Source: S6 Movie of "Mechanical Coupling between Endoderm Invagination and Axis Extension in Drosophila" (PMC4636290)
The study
The authors film gastrulating Drosophila embryos, track cells of the germband (the tissue that lengthens the body axis) and measure how their apical shapes change, in wild type and in mutants lacking particular gastrulation movements, to look for forces from outside the tissue.

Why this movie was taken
It is the example Kr; tsl double mutant (embryo KrtslCL040713), to compare with Kr alone. Loss of tsl abolishes posterior endoderm invagination; loss of Kr removes most polarized cell intercalation in the trunk. Left: projected spinning-disc confocal z-stack of the ventral side near the posterior end (tail to the right), cell junctions labelled with ubi-DE-cad-GFP. Right: tracked cell outlines (grey), mesoderm and mesectoderm cells excluded; coloured dots give the rate of anteroposterior (AP, horizontal) cell length change, blue to red, 0 to 0.06 proportion per minute, calculated over a 2 min window. Frames are 30 s apart, covering 0 to 30 min of germband extension, at about 20.5 °C. The printed frame numbers (52 to 112) are not times. No scale bar.

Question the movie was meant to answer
In this double mutant, do germband cells change length along the AP axis, and if so where and when?

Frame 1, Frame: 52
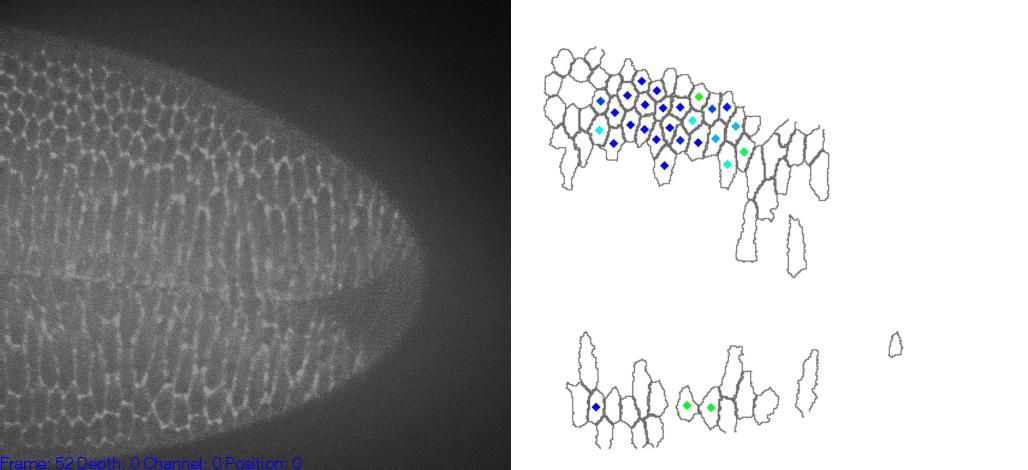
The germband is a single-layered epithelium whose cells are joined at their apices by E-cadherin junctions, the contacts lit by DE-cad-GFP. It normally lengthens the body axis in two ways. Pair-rule patterning, which depends on gap genes such as Kr, polarizes myosin II so that cells exchange neighbours. Cells also stretch along AP, and the candidate external source of that stretch is the posterior endoderm, which invaginates at the tail end and could pull on the tissue. Here tsl loss removes that invagination and Kr loss removes most trunk intercalation. If endoderm pulls, AP stretching should be weak or missing; if it persists, another force must act.

At the start of extension, mesoderm internalization appears to be late but not over: the two flanks meet along a ventral midline seam, with a darker gap still at its posterior end. Cells beside the seam are long and narrow across the axis, while more lateral ones are nearly isotropic, as expected if the invaginating mesoderm is drawing the nearby ectoderm ventrally. In wild type that pull is still stretching ectoderm across the axis for several minutes after extension starts (PMC11081494). Most measured lateral cells show AP length change near zero. A few, mainly toward the posterior and on the opposite flank, reach mid-scale, but so few cells are tracked that this is only a hint of AP elongation.

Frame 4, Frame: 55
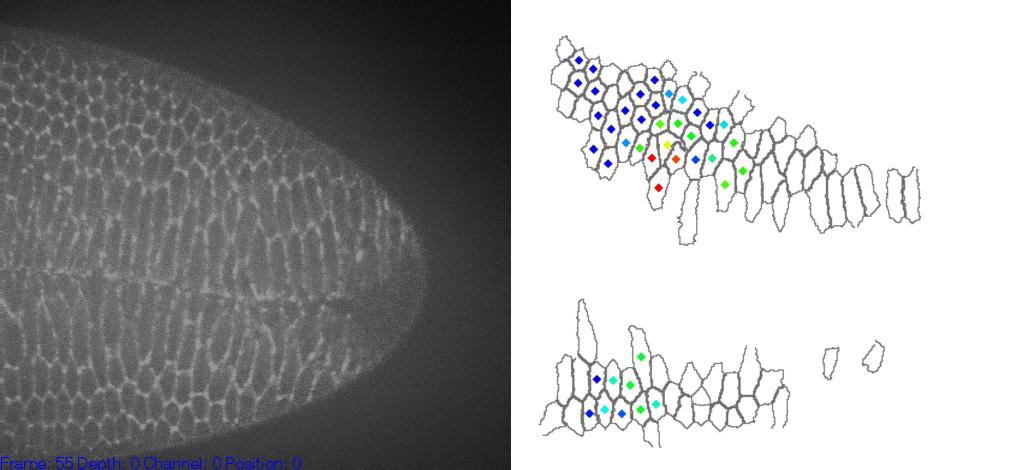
Some germband cells are now lengthening along AP even without the tsl-dependent endoderm, but unevenly. On the better-tracked flank, a cluster at its ventral edge has climbed over 1.5 min from near zero through mid-scale, with a few cells now around the top of the range (about 6% per minute). More lateral and anterior cells stay at the bottom of the scale, which cannot separate no change from shortening. The few measured cells on the other flank are mostly low to intermediate.

The flanks are still sliding toward the midline, and the tracked outlines on the better-tracked flank are still lengthening across the axis by about 3-6% per minute, the fast cluster included. The mesoderm therefore probably still pulls ventrally, and the cells are gaining apical area rather than rounding up. This AP elongation is thus unlikely to be relaxation from that pull; an apical fluctuation, residual rearrangement or outline error in a few cells is as likely. A posterior pull would predict a peak toward the tail; cells there are outlined but not yet measured, so that remains untested.

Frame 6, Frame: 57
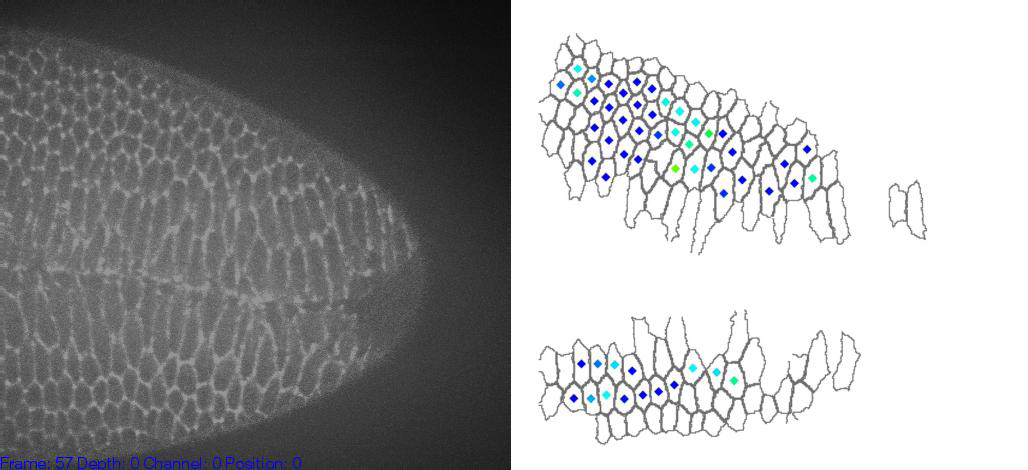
The germband is not sustaining AP elongation: within about a minute, the strongly lengthening cluster on the better-tracked flank falls to low or, in a few cells, intermediate rates. Most of that drop occurs in the first 30 s. Because each rate spans 2 min, so abrupt a collapse suggests a brief apical fluctuation or outline error in a few cells, so the climb noted earlier was not the start of a lasting stretch.

Cells nearer the tail are now measured. A few were moderate 30 s ago, but most are now near zero, with one still intermediate. This gives no sign of a posterior-peaked AP stretch, as expected if the missing endoderm invagination normally supplies the pull, although it is early and the most posterior cells remain unmeasured. Cells beside the midline seam stay long and narrow across the axis. On the better-tracked flank, outlines still lengthen in that direction, though more slowly, so the mesoderm's pull is probably weakening but has not clearly reversed. Low values could still hide AP shortening.

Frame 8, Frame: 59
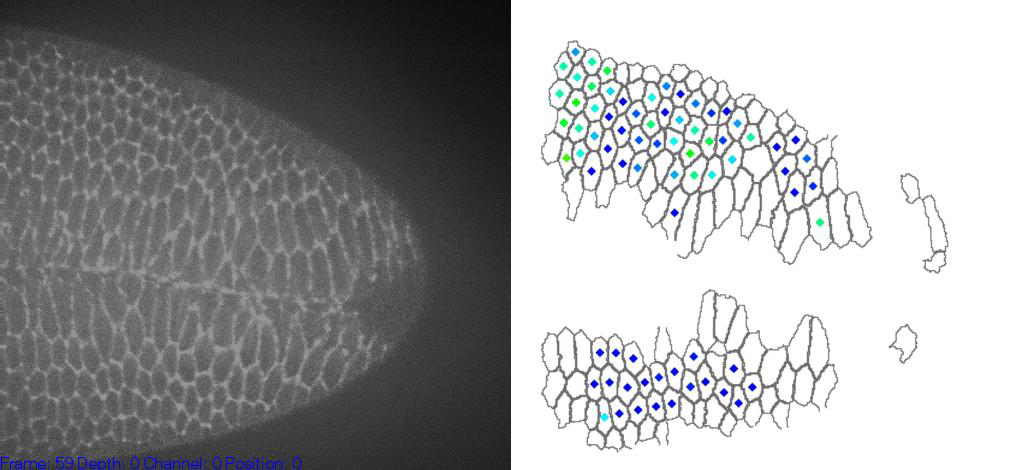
The germband is now lengthening modestly along AP in part of one flank, well away from the tail. On the better-tracked flank, a group of neighbouring anterior cells rises from mostly near zero to roughly 2-3% per minute within 30 s and largely stays there, while a looser central patch is also at intermediate rates. This shared change is more convincing than the earlier isolated fast cells, though the overlapping 2 min windows make successive values partly dependent. The previous note's view that elongation was not sustained was therefore too general.

Near the tail, a few cells rise briefly and then most return to near zero; one newly measured, more ventral cell is intermediate. That is not the posterior-peaked stretch expected from an endoderm pull. Almost all measured cells on the opposite flank fall to the bottom of the scale, so the elongation is local and one-sided. The stretch across the axis is meanwhile ending: tracked outlines stop lengthening in that direction on the better-tracked flank and already shorten by about 2-3% per minute on the other. Mesoderm's pull is probably easing, so relaxation can now contribute, although midline-adjacent cells remain long and narrow.

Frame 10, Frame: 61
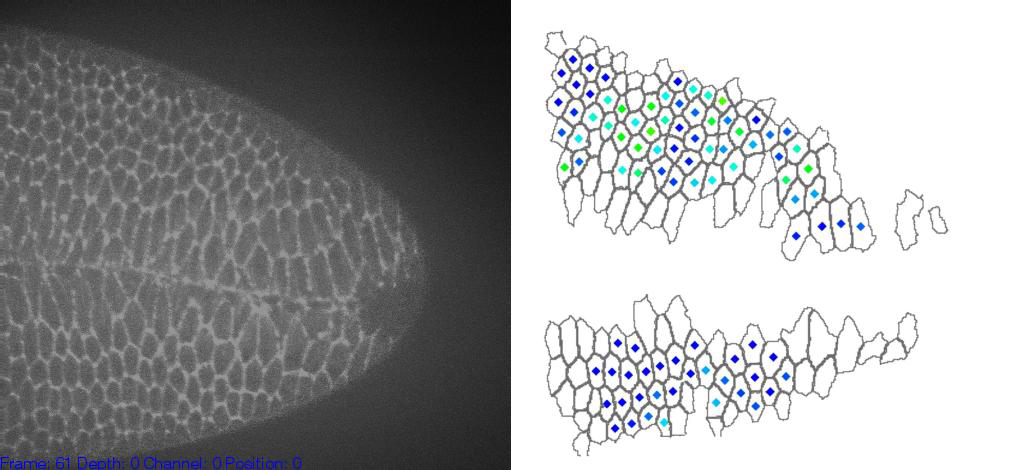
Germband cells are still lengthening along AP only in short-lived patches, with no sustained stretch. On the better-tracked flank, the anterior group that had been elongating together drops to near zero in most cells within a minute. The central patch meanwhile broadens and peaks at roughly 3-4% per minute, then falls back to a mix of low and intermediate rates. The anterior elongation noted earlier was therefore a brief episode, not the onset of steady extension.

Nearer the tail, a small lateral group then rises from near zero to about 1-3% per minute, but the newly measured cells further posterior and closer to the midline stay low. A strong posterior pull is still not evident. The opposite flank also remains mostly at the bottom of the scale, after a brief, weak rise at its posterior edge.

Tracked cells on both flanks now shorten across the axis by about 2-3% per minute, so recovery from mesoderm's ventral pull has probably begun, even though midline-adjacent cells are still long in that direction. Apical actomyosin pulses could cause the brief AP fluctuations on top of it, but myosin is not imaged.

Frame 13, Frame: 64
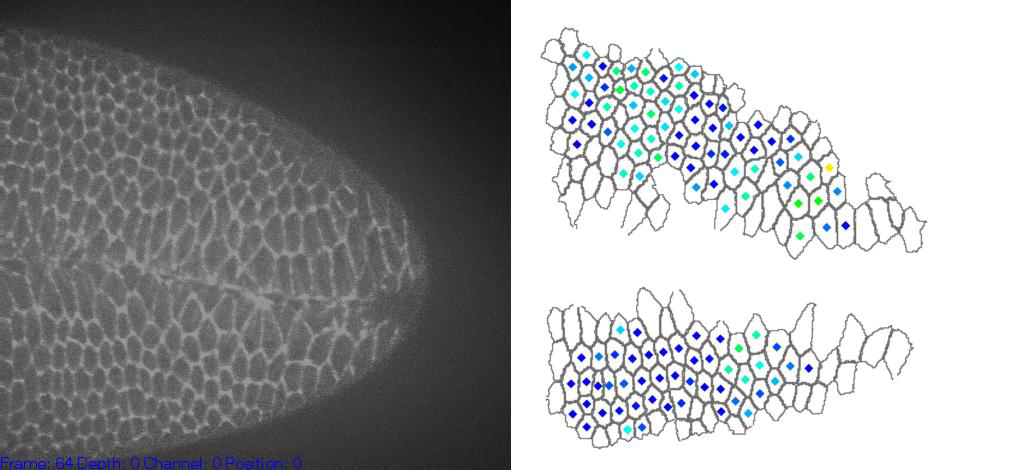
Germband cells nearer the tail are now elongating along AP for longer than earlier patches did, and on both flanks. On the better-tracked flank, a small group there holds roughly 2-4% per minute throughout these 1.5 min, and a more ventral neighbour joins it, while the rearmost measured cells stay low. On the opposite flank, a patch in the posterior half rises to about 3% within 30 s, spreads, then settles near 2%; cells anterior to it stay mostly near zero. The earlier impression of a one-sided response no longer holds.

This is still not a clean posterior-to-anterior gradient. A separate anterior-central patch surges to about 4-5% and falls back within 30 s, with near-zero cells between it and the tail group. Cells on both flanks keep shortening across the axis, by about 3-5% per minute, as the flanks close on the midline. Without the tsl-dependent invagination, the posterior AP stretch therefore probably includes cells rounding up after mesoderm's pull. Many cells shorten across the axis without gaining AP length, however, so residual rearrangement or local strain must decide where elongation appears. Tilt of the curved surface could also bias AP lengths there.

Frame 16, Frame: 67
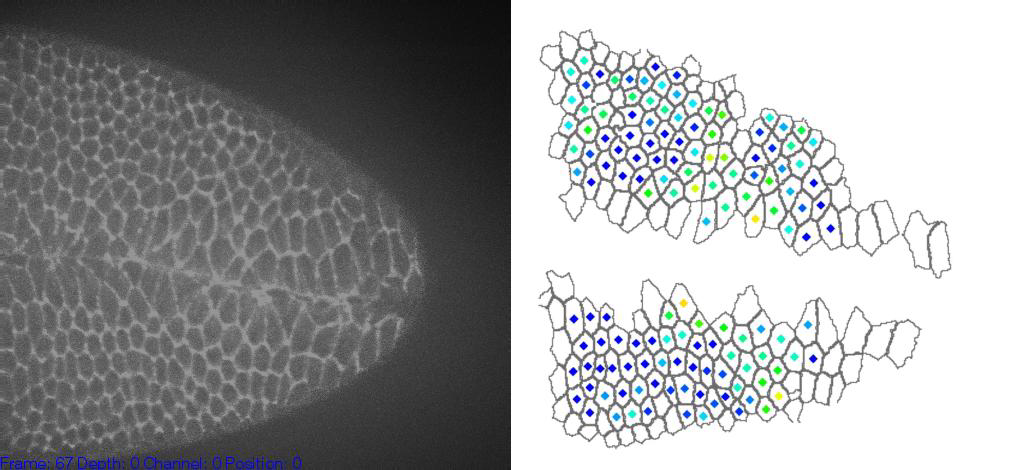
Germband cells are now elongating along AP in a posterior-central zone on both flanks, more persistently than in the earlier flickering patches. On the better-tracked flank, the stretch peaks just anterior to the previous tail group: one ventral-edge cell reaches the top of the scale, then eases but stays high, while neighbours hold about 3-4% per minute. The tail group itself mostly drops to near zero within a minute. On the opposite flank, the posterior patch persists and strengthens to about 3-4%, with anterior cells largely near zero. A midline-side group there rises only in the last 30 s, so it needs confirming.

Elongation that falls off toward the tail on the better-tracked flank argues against a pull originating there, consistent with the missing endoderm invagination. The elongating cells gain AP length at about 4% per minute while losing about 4-6% across the axis, with little change in apical area. That is the signature of cells rounding up as mesoderm's ventral pull eases, although residual intercalation stress could contribute. The more anterior surge on the better-tracked flank again lasts about 30 s, so it is probably fluctuation or tracking error.

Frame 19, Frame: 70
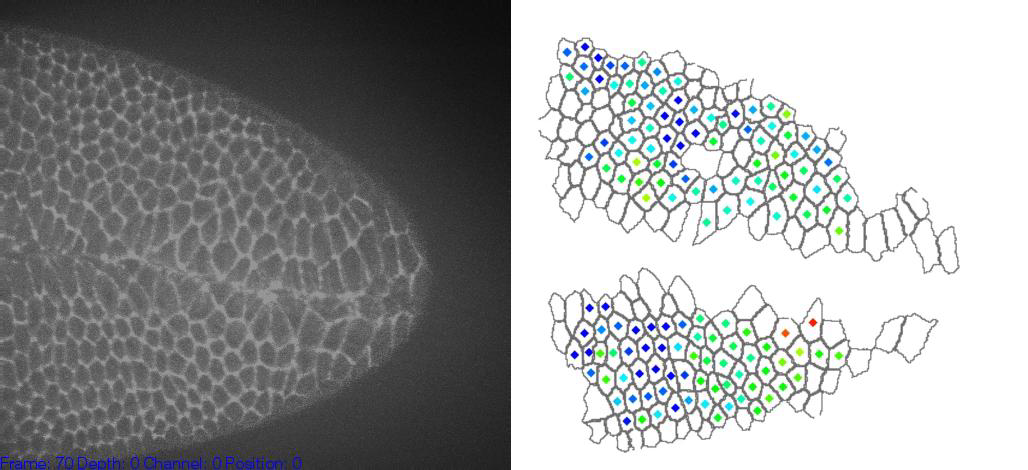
Germband cells are now elongating along AP across much of the posterior half. On the opposite flank, the earlier patch grows into a nearly continuous field at about 2-4% per minute, reaching the rearmost measured cells, while most cells anterior to it stay near zero. The better-tracked flank's tail group also recovers, though unevenly, to about 2-3%. This corrects my reading that elongation falls off toward the tail.

A posterior bias without the tsl-dependent invagination shows that location alone cannot identify an endoderm pull; the comparison with Kr alone must show how much stretch is missing. The fastest cells are still exchanging length across the axis for length along it: on the opposite flank they lose about 4-5% per minute across while apical area stays nearly constant. Rounding after mesoderm internalization is therefore a likely source, even though many cells beside the seam near the tail remain long across the axis. Surface curvature could also contribute.

The midline-side rise was real but brief: its fastest cells ease within about a minute, and two cells further posterior now approach the top of the scale. Those two need confirming, as does the new anterior-ventral patch on the better-tracked flank.

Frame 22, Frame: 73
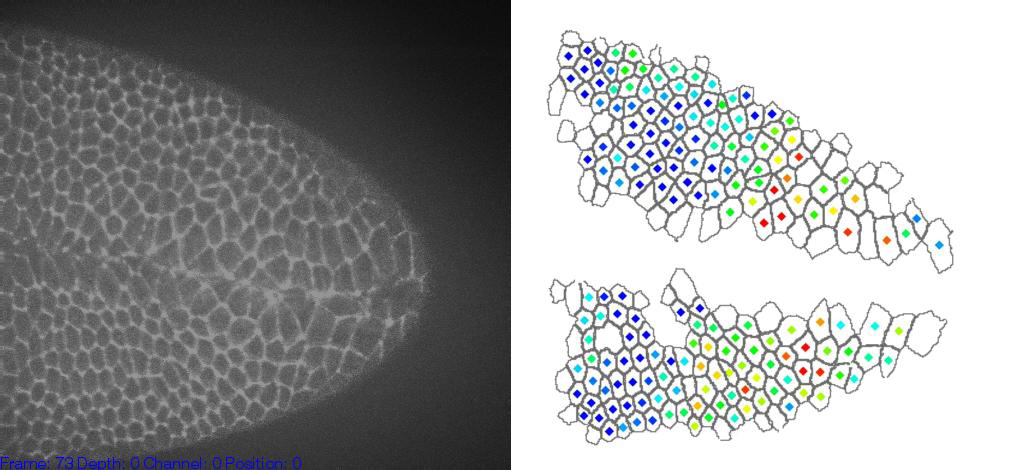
Posterior germband cells on both flanks now elongate along AP faster and more coherently than before, even without the tsl-dependent invagination. Over 1.5 min, many rise from about 2-4% per minute to 4-6%, spreading from scattered cells to neighbouring groups. The two fast midline-side cells ease, then rise again with their neighbours, so that stretch is probably real. Most anterior cells are at or near zero on both flanks, and the anterior-ventral patch on the better-tracked flank has disappeared.

Elongation thus rises toward the tail on both flanks, from a mean near 1% per minute or less anteriorly to about 4%, and levels off or dips only among the few newly measured rearmost cells. Such a gradient would normally suggest a posterior pull, yet it forms here without endoderm invagination. On the opposite flank the posterior cells lose as much across the axis as they gain along it, without net area gain, so rounding after mesoderm internalization explains much of it. On the better-tracked flank the fastest cells also gain some apical area, so a modest tension from residual intercalation or from tissue moving over the curved pole may add to it. Cells at the bottom of the scale shorten by only about 1% per minute.

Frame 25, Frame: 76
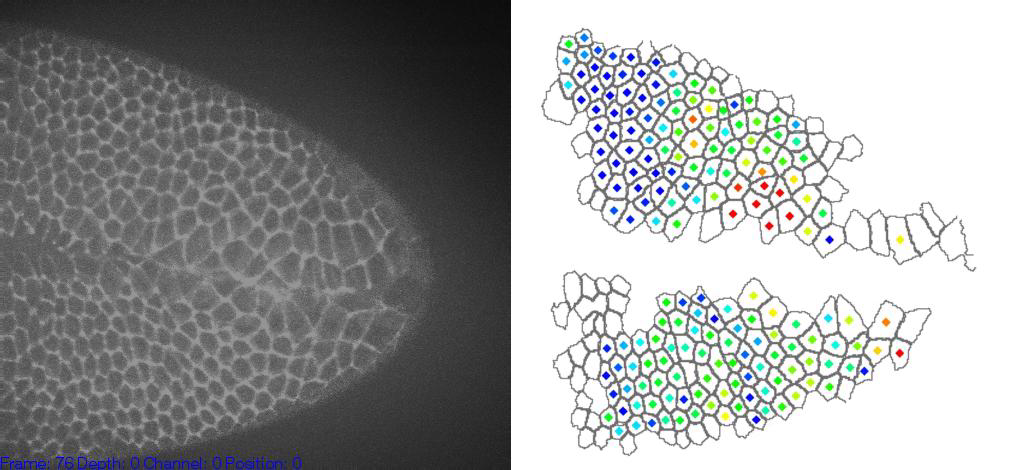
Posterior germband cells keep elongating along AP, but the fastest stretch now differs between flanks. On the better-tracked flank, a ventral-edge group eases over the first 30 s, then about seven neighbours climb to the top of the scale and mostly stay there. Moderate elongation extends laterally from them, while most anterior cells remain at or near zero. On the opposite flank, the fast patches subside, including a lateral one that surges for about 30 s, leaving a broader field mostly at 1-3% per minute.

A few rearmost cells also reach high rates, on one flank only briefly, so the stretch reaches the tail, although sparse tracking over the curved pole makes this signal uncertain.

Many posterior cells that were long across the axis have by now become nearly isotropic with little change in apical area, which fits recovery after mesoderm internalization. However, shortening across the axis is now slow on the better-tracked flank, where the fastest cells instead gain apical area at about 4% per minute. This part looks more like stretch under tension than rounding, with residual rearrangement or local strain as possible sources. Some seam cells remain long across the axis. Endoderm invagination is evidently not required for some AP elongation.

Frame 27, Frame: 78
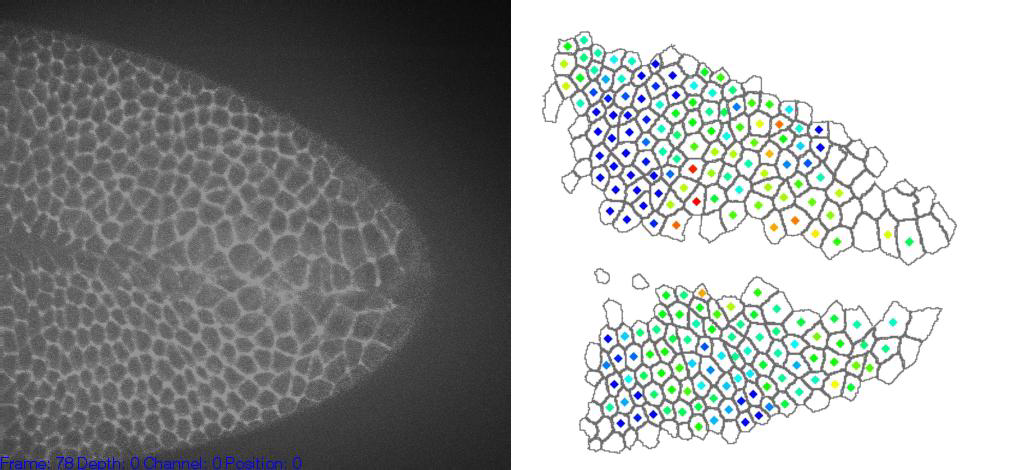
Posterior germband cells keep elongating along AP, but the fastest stretch eases and leaves a more even, moderate extension. On the better-tracked flank, the ventral-edge group stays near the top of the scale for another 30 s, then most cells fall to about 3-5% per minute. A few cells just anterior to it are now fastest, next to neighbours still near zero. On the opposite flank, rearmost and midline-side cells surge for 30 s and subside, while the broad field holds at roughly 2-3%.

Both flanks ease in the same 30 s, faster than 2 min rates should change if strain faded gradually, so a small embryo shift or outline error over the curved pole may have inflated the peaks. The broad field is the firmer evidence for stretch without endoderm invagination. Many posterior cells near the seam are now rounded, and shortening across the axis has nearly stopped on both flanks, so recovery from mesoderm's pull is almost complete and can supply little more AP length. The far anterior-lateral corner also rises modestly, so slow stretch is not purely posterior.

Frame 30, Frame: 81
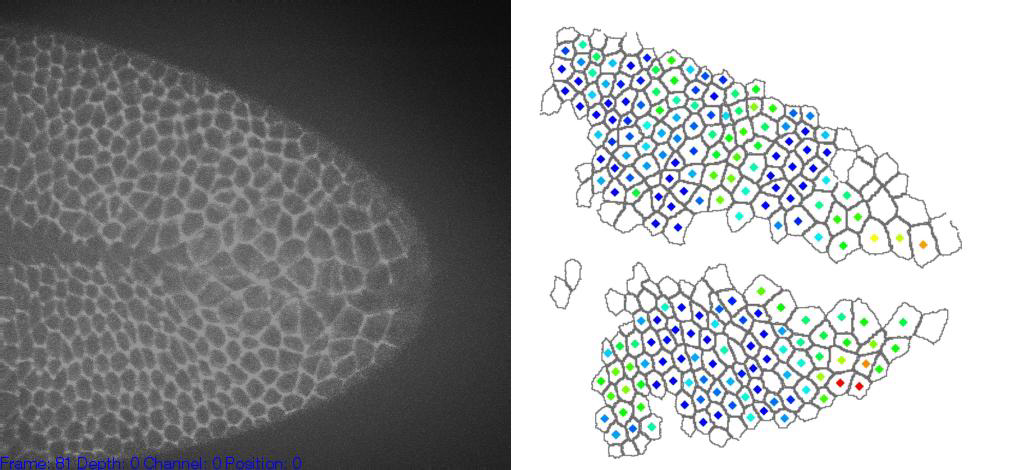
The broad AP stretch of the posterior germband is now dying away, leaving fast elongation mainly near the tail. On the opposite flank, the central field falls over 1.5 min from about 2-3% per minute to mostly near zero. On the better-tracked flank, the ventral-edge focus also subsides, leaving a narrow central band at about 2-3%. The even extension I described last time was therefore short-lived, as was the rise in the far anterior-lateral corner.

Meanwhile, two or three lateral cells near the tail on the opposite flank climb to the top of the scale and stay there, while the rearmost row on the other flank peaks and starts to ease. With the endoderm invagination removed, this tail peak probably reflects local strain or cells moving over the curved pole; few cells support it.

The broad stretch fades just as cells stop shortening across the axis, which fits limited relaxation after mesoderm internalization that has now run its course, though near-zero values could hide AP shortening. A separate anterior group on the opposite flank rises to about 3% and holds for a minute, which posterior relaxation alone would not explain.

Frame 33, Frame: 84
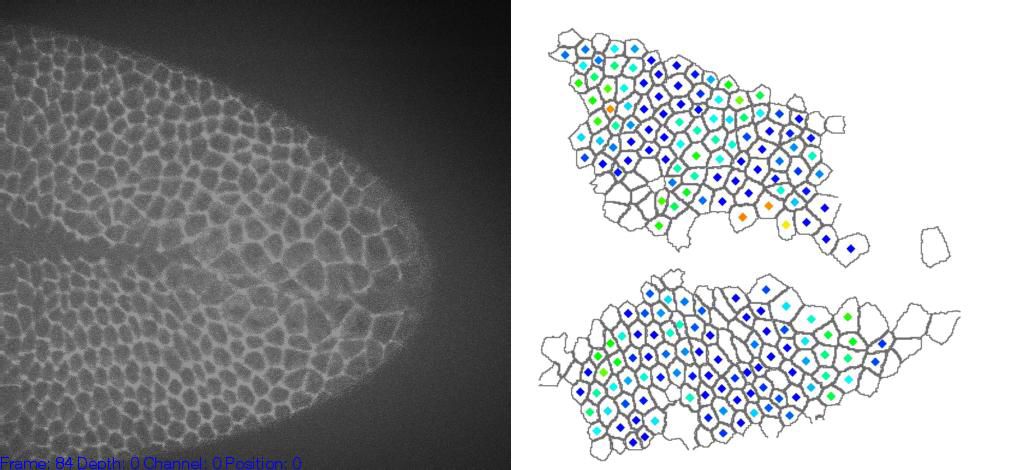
Posterior germband cells are losing the last of their shared AP stretch. On the opposite flank, elongation near the tail first spreads to neighbours at about 3-5% per minute for 30 s, then eases over a minute to roughly 2-3%, with the rearmost measured cells lower. The central field stays mostly near zero. On the better-tracked flank, the central band weakens to a patch at about 2%. Its fast rearmost row drops out of measurement, so its decline cannot be followed, but the few ventral cells still measured toward the tail are near zero.

Stretch that fades without being renewed fits a limited strain, probably recovery after mesoderm internalization, rather than the sustained pull the absent endoderm would supply. AP shortening remains hidden.

On the better-tracked flank, anterior-lateral cells surge and mostly ease to moderate rates; being at the edge of tracking, they are weak evidence. Three ventral-edge cells reach about 4-5% only at the end and need confirming.

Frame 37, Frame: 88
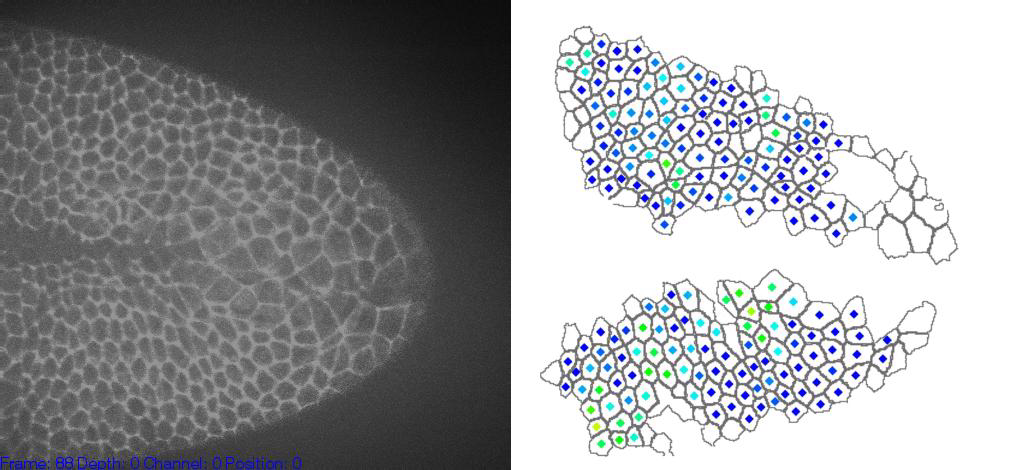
Posterior germband cells have largely stopped elongating along AP, about 18 min into extension. On the opposite flank, cells near the tail hold about 2-3% per minute for 30 s, then drop together to near zero and stay there. On the better-tracked flank, the three fast ventral-edge cells slow within 30 s, so they did not mark a renewed stretch. Their posterior-lateral neighbours rise briefly, then mostly fall, along with the central patch. This strengthens the case for a limited, transient strain without a sustained posterior pull, although near-zero values may include AP shortening.

On the opposite flank, modest elongation of about 2-3% now appears in the anterior half, broadening before partly easing, and in a small midline-side cluster that persists for about a minute. Residual rearrangement or delayed local relaxation could drive it. Three very fast cells there slow within 30 s beside a tracking gap, so they may be outline errors.

